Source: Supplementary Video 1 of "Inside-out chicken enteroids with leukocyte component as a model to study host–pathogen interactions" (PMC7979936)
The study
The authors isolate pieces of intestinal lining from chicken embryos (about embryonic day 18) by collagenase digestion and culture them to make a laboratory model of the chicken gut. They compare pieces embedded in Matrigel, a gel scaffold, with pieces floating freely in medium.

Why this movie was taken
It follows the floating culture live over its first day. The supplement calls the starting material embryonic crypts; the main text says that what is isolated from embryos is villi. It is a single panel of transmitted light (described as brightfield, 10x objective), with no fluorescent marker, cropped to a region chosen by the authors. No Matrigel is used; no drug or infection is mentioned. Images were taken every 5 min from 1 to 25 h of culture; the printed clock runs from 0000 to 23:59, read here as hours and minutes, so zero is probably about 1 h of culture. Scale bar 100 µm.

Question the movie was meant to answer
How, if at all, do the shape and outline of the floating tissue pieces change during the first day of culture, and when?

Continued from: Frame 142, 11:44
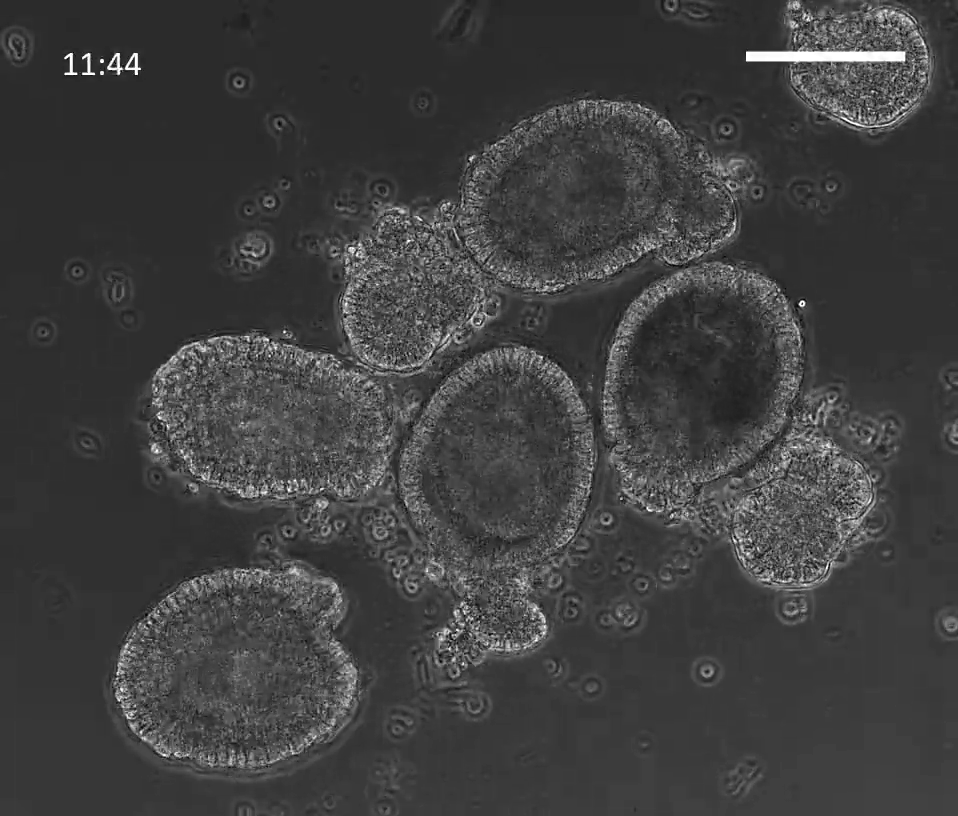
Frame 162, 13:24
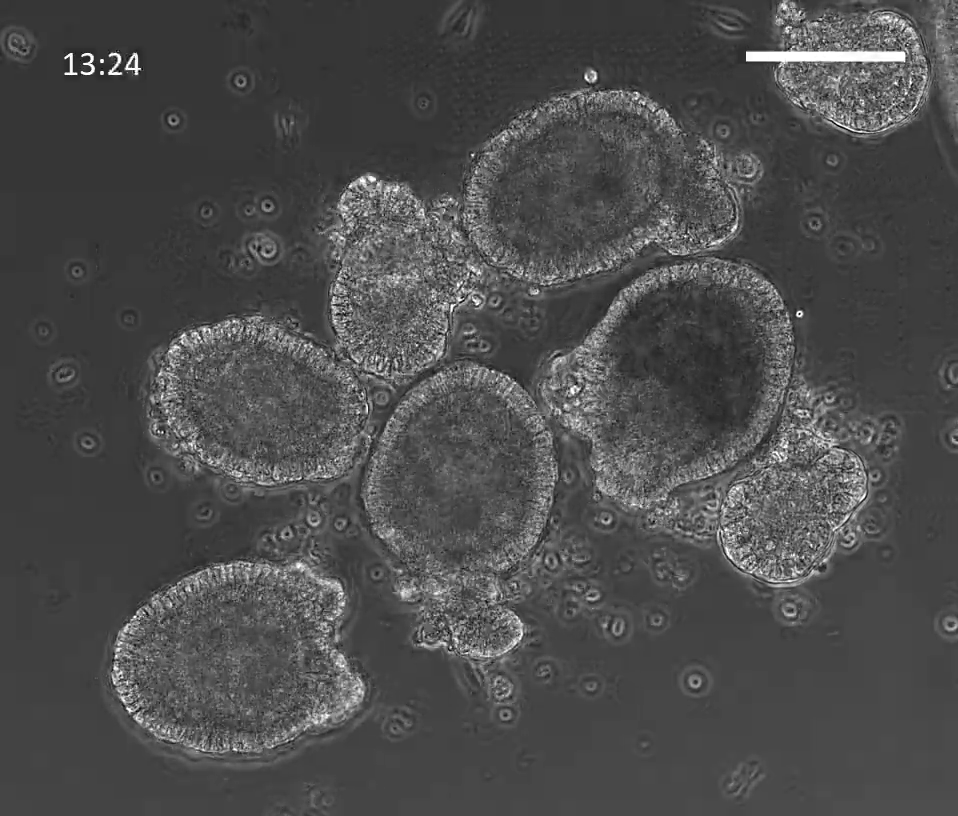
The epithelium keeps filling and emptying, and the bell-shaped fragment now joins in. Between 11:59 and 12:19 it shrinks from about 150 to 136 µm long and narrows too, then regains its size by 12:34 and reaches about 160 µm by 13:24. Shrinkage and recovery in both dimensions fit a leak followed by fluid pumping better than turning. Its notch deepens between two curled lips; it may be the leak site, but that is not shown.

The swollen fragment shortens to about 130 µm, mainly from 12:49 to 13:09, with a clear palisade, probably as it loses fluid.

The dark-centred piece broadens from about 12:34, then by 13:24 a cone of loose cells without a palisade projects from its flank. Internal pressure may have breached the sheet, or rotation may have exposed torn tissue.

The small piece's cap pushes out again as a rounded lobe, so its earlier merging was not lasting. The central fragment's rim extends farther toward its neck, while the knob persists.

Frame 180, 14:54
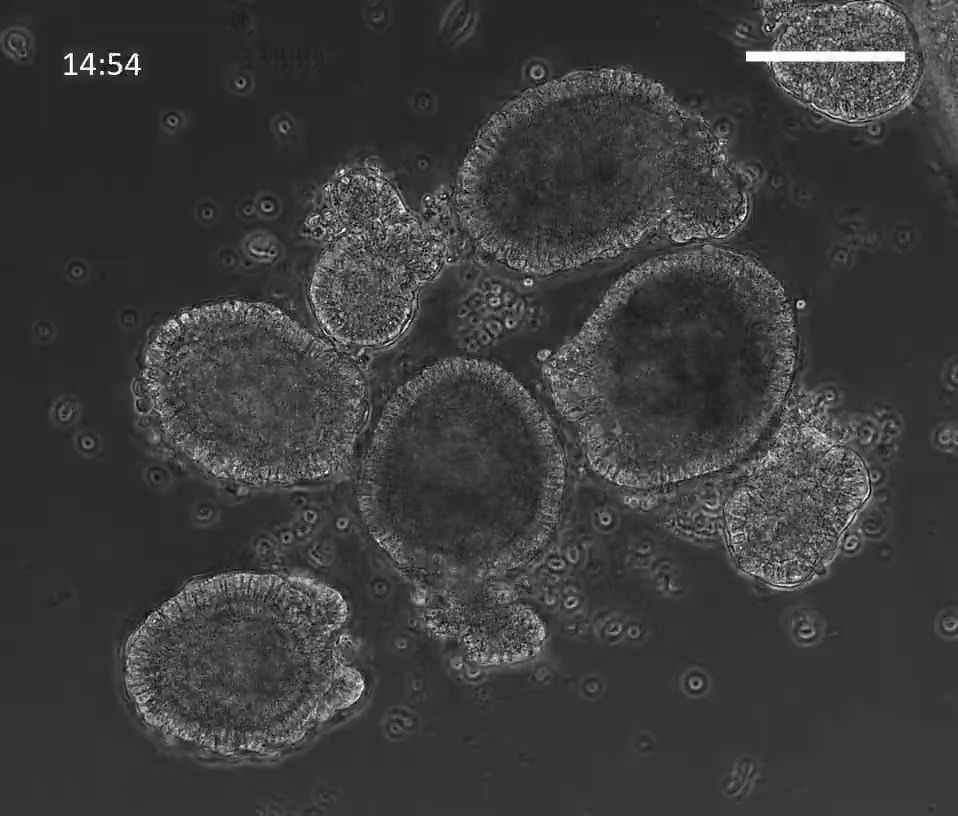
The small piece now alternates between pinching into two bodies and filling back into one, the clearest cycle so far. By 13:39 its pear shape narrows into a rimmed sphere about 70 µm wide with a separate cap. By 14:24 to 14:39 it swells and the boundary blurs, then by 14:54 it pinches again. Probably pumped fluid opens the neck until a leak or contraction empties it, although rolling could add to this. The cap stays attached throughout, so it is a connected lobe rather than discarded tissue.

The dark-centred piece's lower torn end rounds in by 14:09 and its palisade extends along that flank. Its cone of loose cells retracts, broadens at 14:39, then shrinks to a point, so the breach is being drawn in but is not shown sealed.

The central fragment widens from about 119 to 128 µm, and the swollen fragment refills mainly after 14:39. The bell-shaped fragment instead shrinks slightly to about 150 µm as its rim deepens and its lips curl closer, probably from lower internal pressure.

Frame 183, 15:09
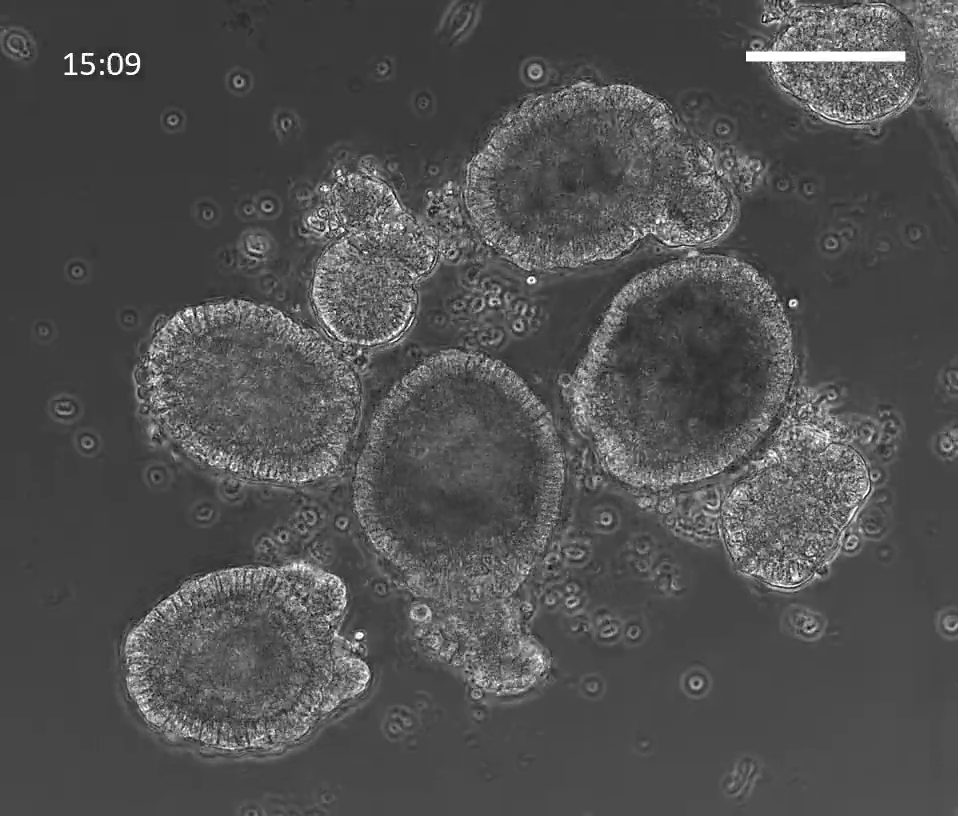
The longest fragment now appears to leak. Between 14:54 and 14:59 it shortens from about 180 to 172 µm and narrows from about 128 to 117 µm, its interior lightens and its palisade deepens, then it shrinks slowly to about 169 µm. Rapid loss in both dimensions fits a pressure release better than turning. Its lobe becomes sharply set off by a notch, and loose cells spread outward beside it by 15:09, so the torn end is a likely exit, though outflow is not seen directly.

The dark-centred piece's pointed breach flattens over the same 15 minutes. A palisade now follows that flank, with only a small bump and a rounded cell outside, so the epithelium has probably drawn over the gap; rotation could contribute, and sealing is unproven.

The central fragment's knob instead extends by nearly 20 µm as the neck becomes a broad taper, probably as core or fluid moves into it. The small piece stays pinched, with a deeper cleft on its flank. The swollen and bell-shaped fragments change little.

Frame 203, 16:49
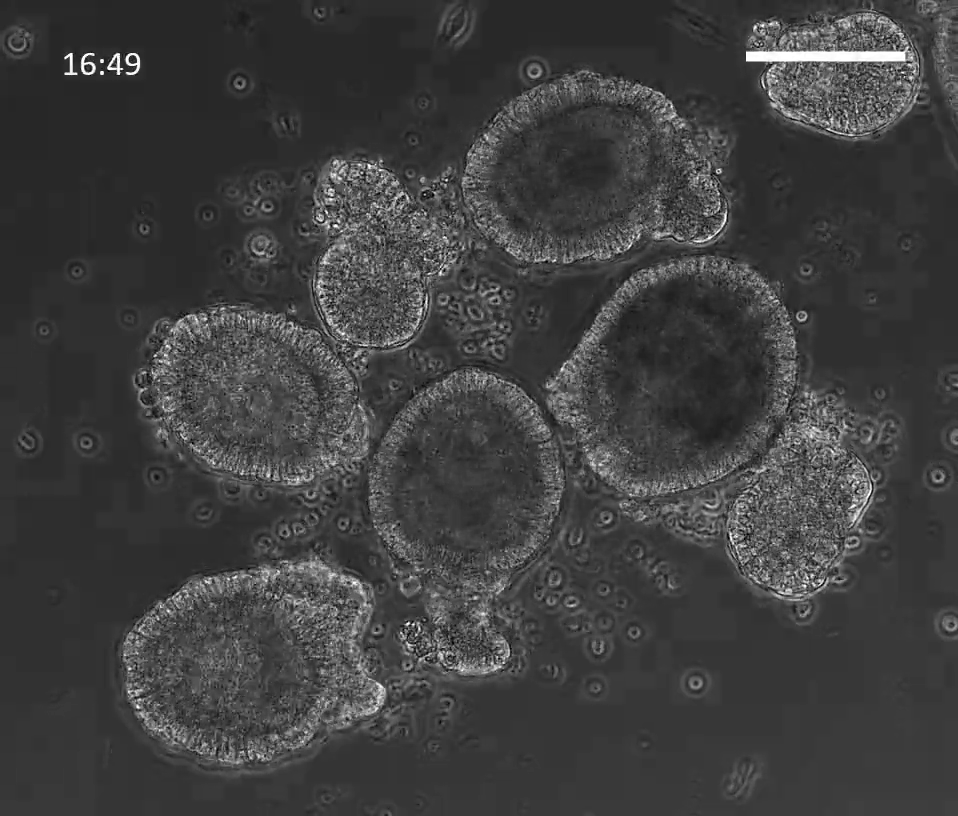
The central fragment empties and tightens its torn end. Between 15:24 and 15:44 its body narrows from about 130 to 120 µm, the broad taper shrinks to a neck, and the palisade becomes traceable around most of the lower body. It then holds that size. Probably fluid escapes and contraction at the opening gathers the epithelium around it. The knob stays attached but shortens, and rounded cells form a clump beside it by 16:14, so some torn tissue is probably being shed.

The bell-shaped fragment instead fills, mostly after 16:14, from about 153 to 164 µm long and 117 to 127 µm across. Its curled lips broaden and its notch opens into a shallow bay, as expected if pressure unfolds the rim.

The dark-centred piece's flank pushes out again into a cone by 16:49, so the gap that seemed covered remains a weak point. The small piece's cleft fades as its sphere enlarges slightly, fitting renewed filling.

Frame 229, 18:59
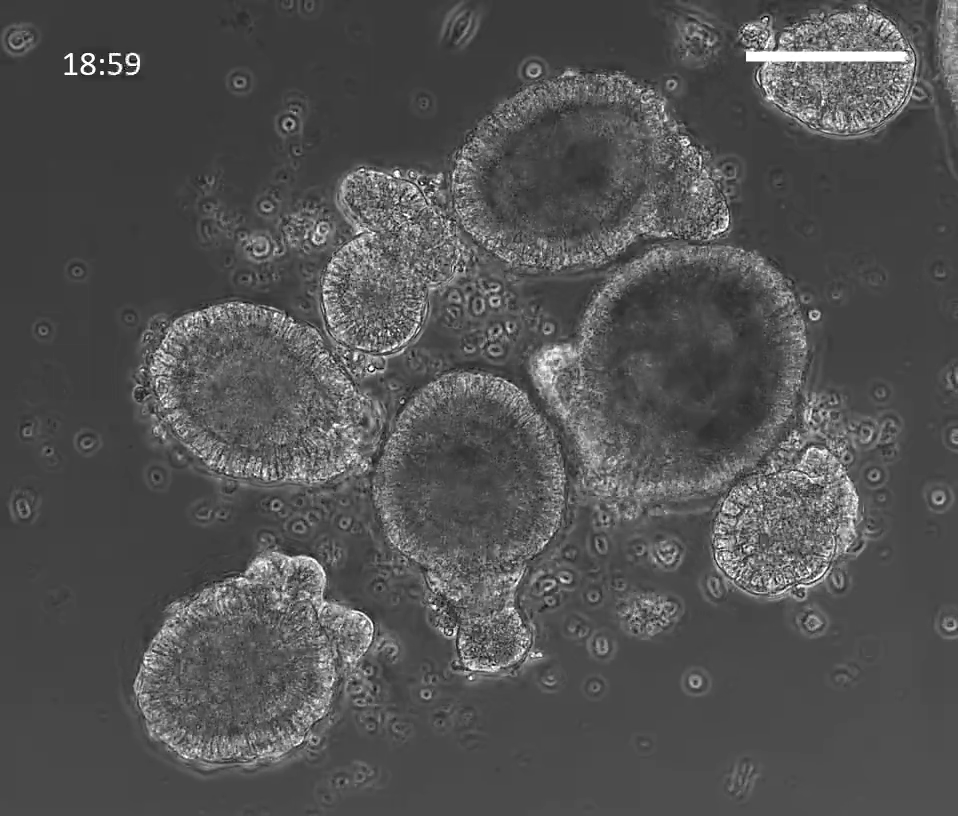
The fragments now converge on one form: a rounded epithelial body carrying smaller attached lobes. The bell-shaped fragment shows it best. It shrinks from about 165 to 150–155 µm long by 17:34, refills past 18:14, and peaks at 18:24–18:29, when one former lip balloons outward with the body; by 18:39 both have shrunk. By 18:59 its main body is nearly round, about 125 µm wide, and its deep palisade curves behind the former lips, now smooth lobes outside it. This favours a nearly closed sheet over a gaping rim, though complete sealing is unproven. Lobes that inflate and stay smooth look more like buds of the wall than discarded tissue, although a turn could add to the ballooning. Probably repeated leaks release tension and let contraction tighten the base.

The companion pinches abruptly between 18:39 and 18:59 into a rimmed sphere with a side lobe, so it too is reorganising. The small piece also re-pinches, shrinking as its palisade sharpens.

The dark-centred piece enlarges slightly while its cone becomes a distinct lobe, with rim now visible behind it. The longest fragment swells by 17:54, then slowly loses volume, so filling and leaking continue. The central fragment keeps its size, but its neck thickens and smooths, and its knob persists.

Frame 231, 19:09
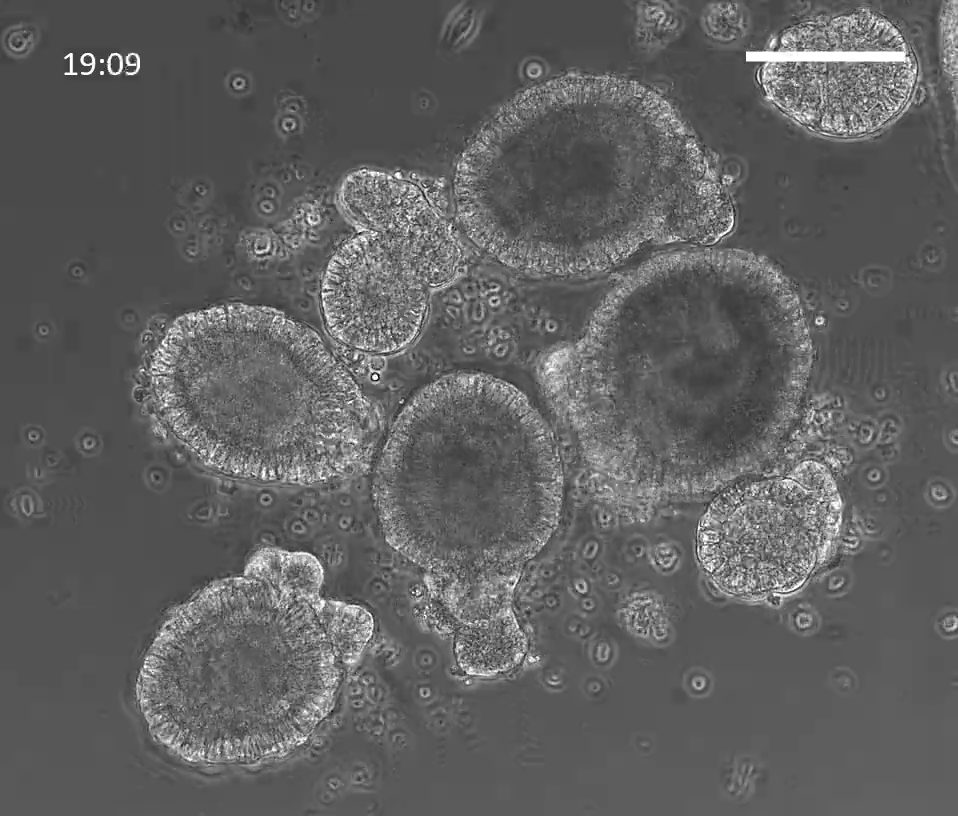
The fragments keep redistributing tissue around their torn ends, without a clear burst or refill. In the longest fragment, the palisade advances along the formerly ragged upper flank and the torn tissue there gathers into a smaller, smoother lobe. Probably the edge contracts and draws epithelium over the core, although a slight roll could bring the same rim into view.

The dark-centred piece goes the other way: its recently distinct lobe blends into a broader shoulder, and fuzzy tissue spreads by about 10 µm beneath it. The rim behind the lobe becomes harder to trace, so the weak point is probably bulging or relaxing again; defocus or rotation remains possible. Its companion moves steadily inward by about 10 µm under the body, keeping its size and side lobe, as expected of a loosely tethered piece swinging.

The other bodies barely change, so their shapes are stable over ten minutes.

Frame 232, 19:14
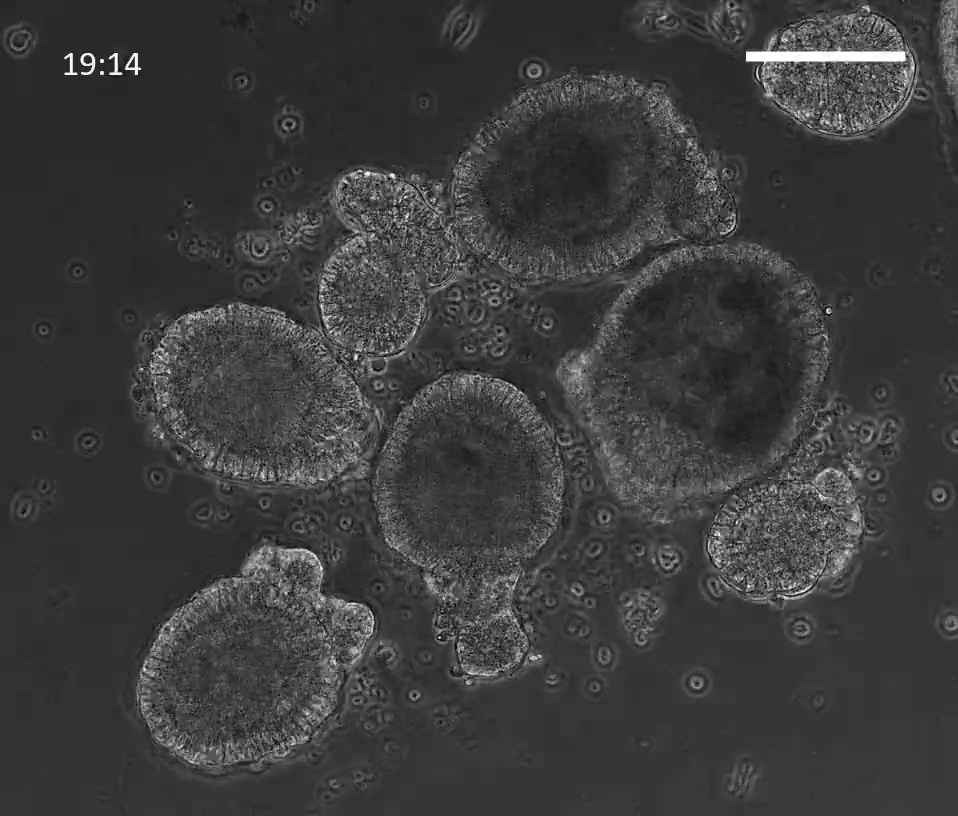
The dark-centred villus fragment moves and turns as one body, carrying its weak flank and torn tissue with it. Its far rim advances by about 13 µm, its flank lobe shifts the same way by about 11 µm, and the lobe narrows back to a distinct cone. The fuzzy tissue beneath it is replaced by a tapered end with a more traceable outline, while the core pattern rearranges. These changes together in five minutes best fit a roll, although slight swelling or contraction could add to it; the overall dimming says nothing about cell death. The lobe's blending at 19:09 therefore probably reflected orientation at least as much as bulging or relaxation.

The companion moves outward with the body by about 7 to 12 µm, reversing its inward swing, which further supports a tether. Its side lobe looks rounder and smaller, perhaps from turning.

The other fragments barely change, so no general burst or refill occurs.

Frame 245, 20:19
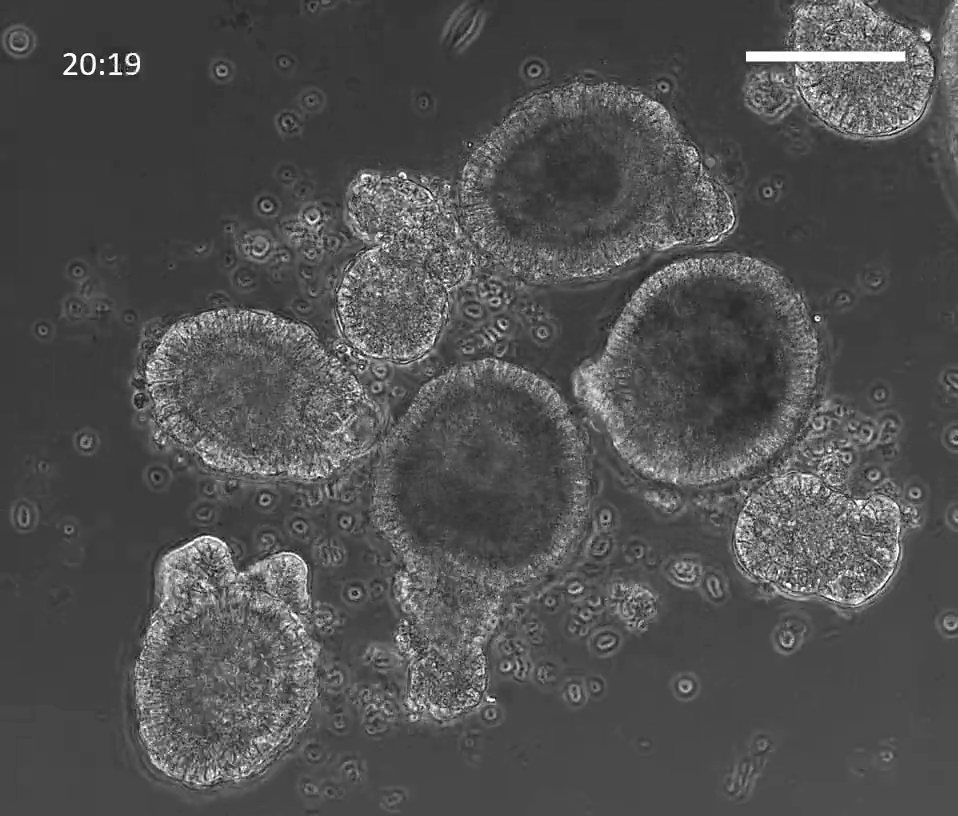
The dark-centred villus fragment empties and closes into its roundest form so far, while the central fragment fills. Between 19:14 and 19:34 the dark-centred body shrinks from about 175 to 150 µm long and also narrows; its ragged tapered end is drawn in, and by 20:19 a palisade surrounds nearly all of it. Shrinkage in both dimensions fits fluid loss plus contraction better than the roll favoured at 19:14, though turning may contribute. Its pointed flank persists, so sealing there remains unproven. The companion shifts outward this time without the body following, which weakens the case for a tight tether, and its side lobe enlarges.

The central fragment widens from about 118 to 134 µm, mostly by 19:49, dips, then recovers. Its neck opens into a broad taper and its knob moves outward, probably under internal pressure.

The bell-shaped fragment turns and, after 19:59, narrows to about 115 µm while its two smooth lobes draw alongside each other. By 20:19 the larger lobe shows radial stripes like those of the tall cells in the body wall, so it is probably covered by columnar epithelium: an outpocketing or bud rather than only torn tissue.

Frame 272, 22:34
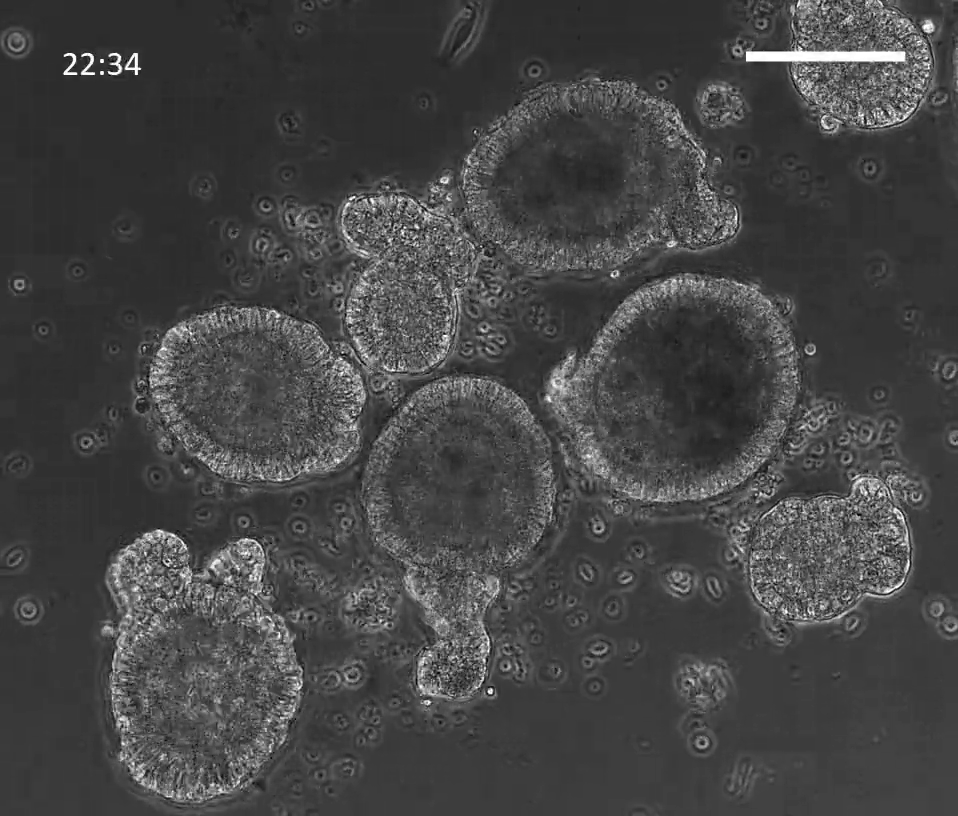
The epithelium keeps drawing closed around the cores, and smaller lobes become set off by narrow necks. Not all of these are damaged tissue: the bell-shaped fragment's larger lobe shows radially striped columnar cells, most clearly near 20:44, before both lobes round up, separate and turn cobbled. The small piece's ragged cap also gains a smooth, striped edge, suggesting surviving epithelium. Both fit early budding; in other floating cultures of this kind, villus fragments close within hours and carry multiple buds by one day (PMC9933378).

The central fragment empties again: its body narrows from about 135 to 125 µm by 21:04, rebounds around 22:00–22:15 and ends near 121 µm. Its broad taper becomes a collar, a tight waist and a rounded knob, probably as fluid escapes and the opening contracts. The swollen fragment's ragged end disappears by 20:34, leaving a palisade with a shallow notch and a body about 130–135 µm long. That tear is probably nearly closed, though neighbours shift in the same minutes, so a small turn may help hide it.

The dark-centred piece swells by 21:04 as its flank cone broadens, then partly deflates. Loose tissue fringes the cone, so the near-complete rim at 20:19 was not a lasting seal, although an arc of epithelium now shows behind it. A cell clump beside the piece at the field's edge drifts free, so some material is genuinely lost.

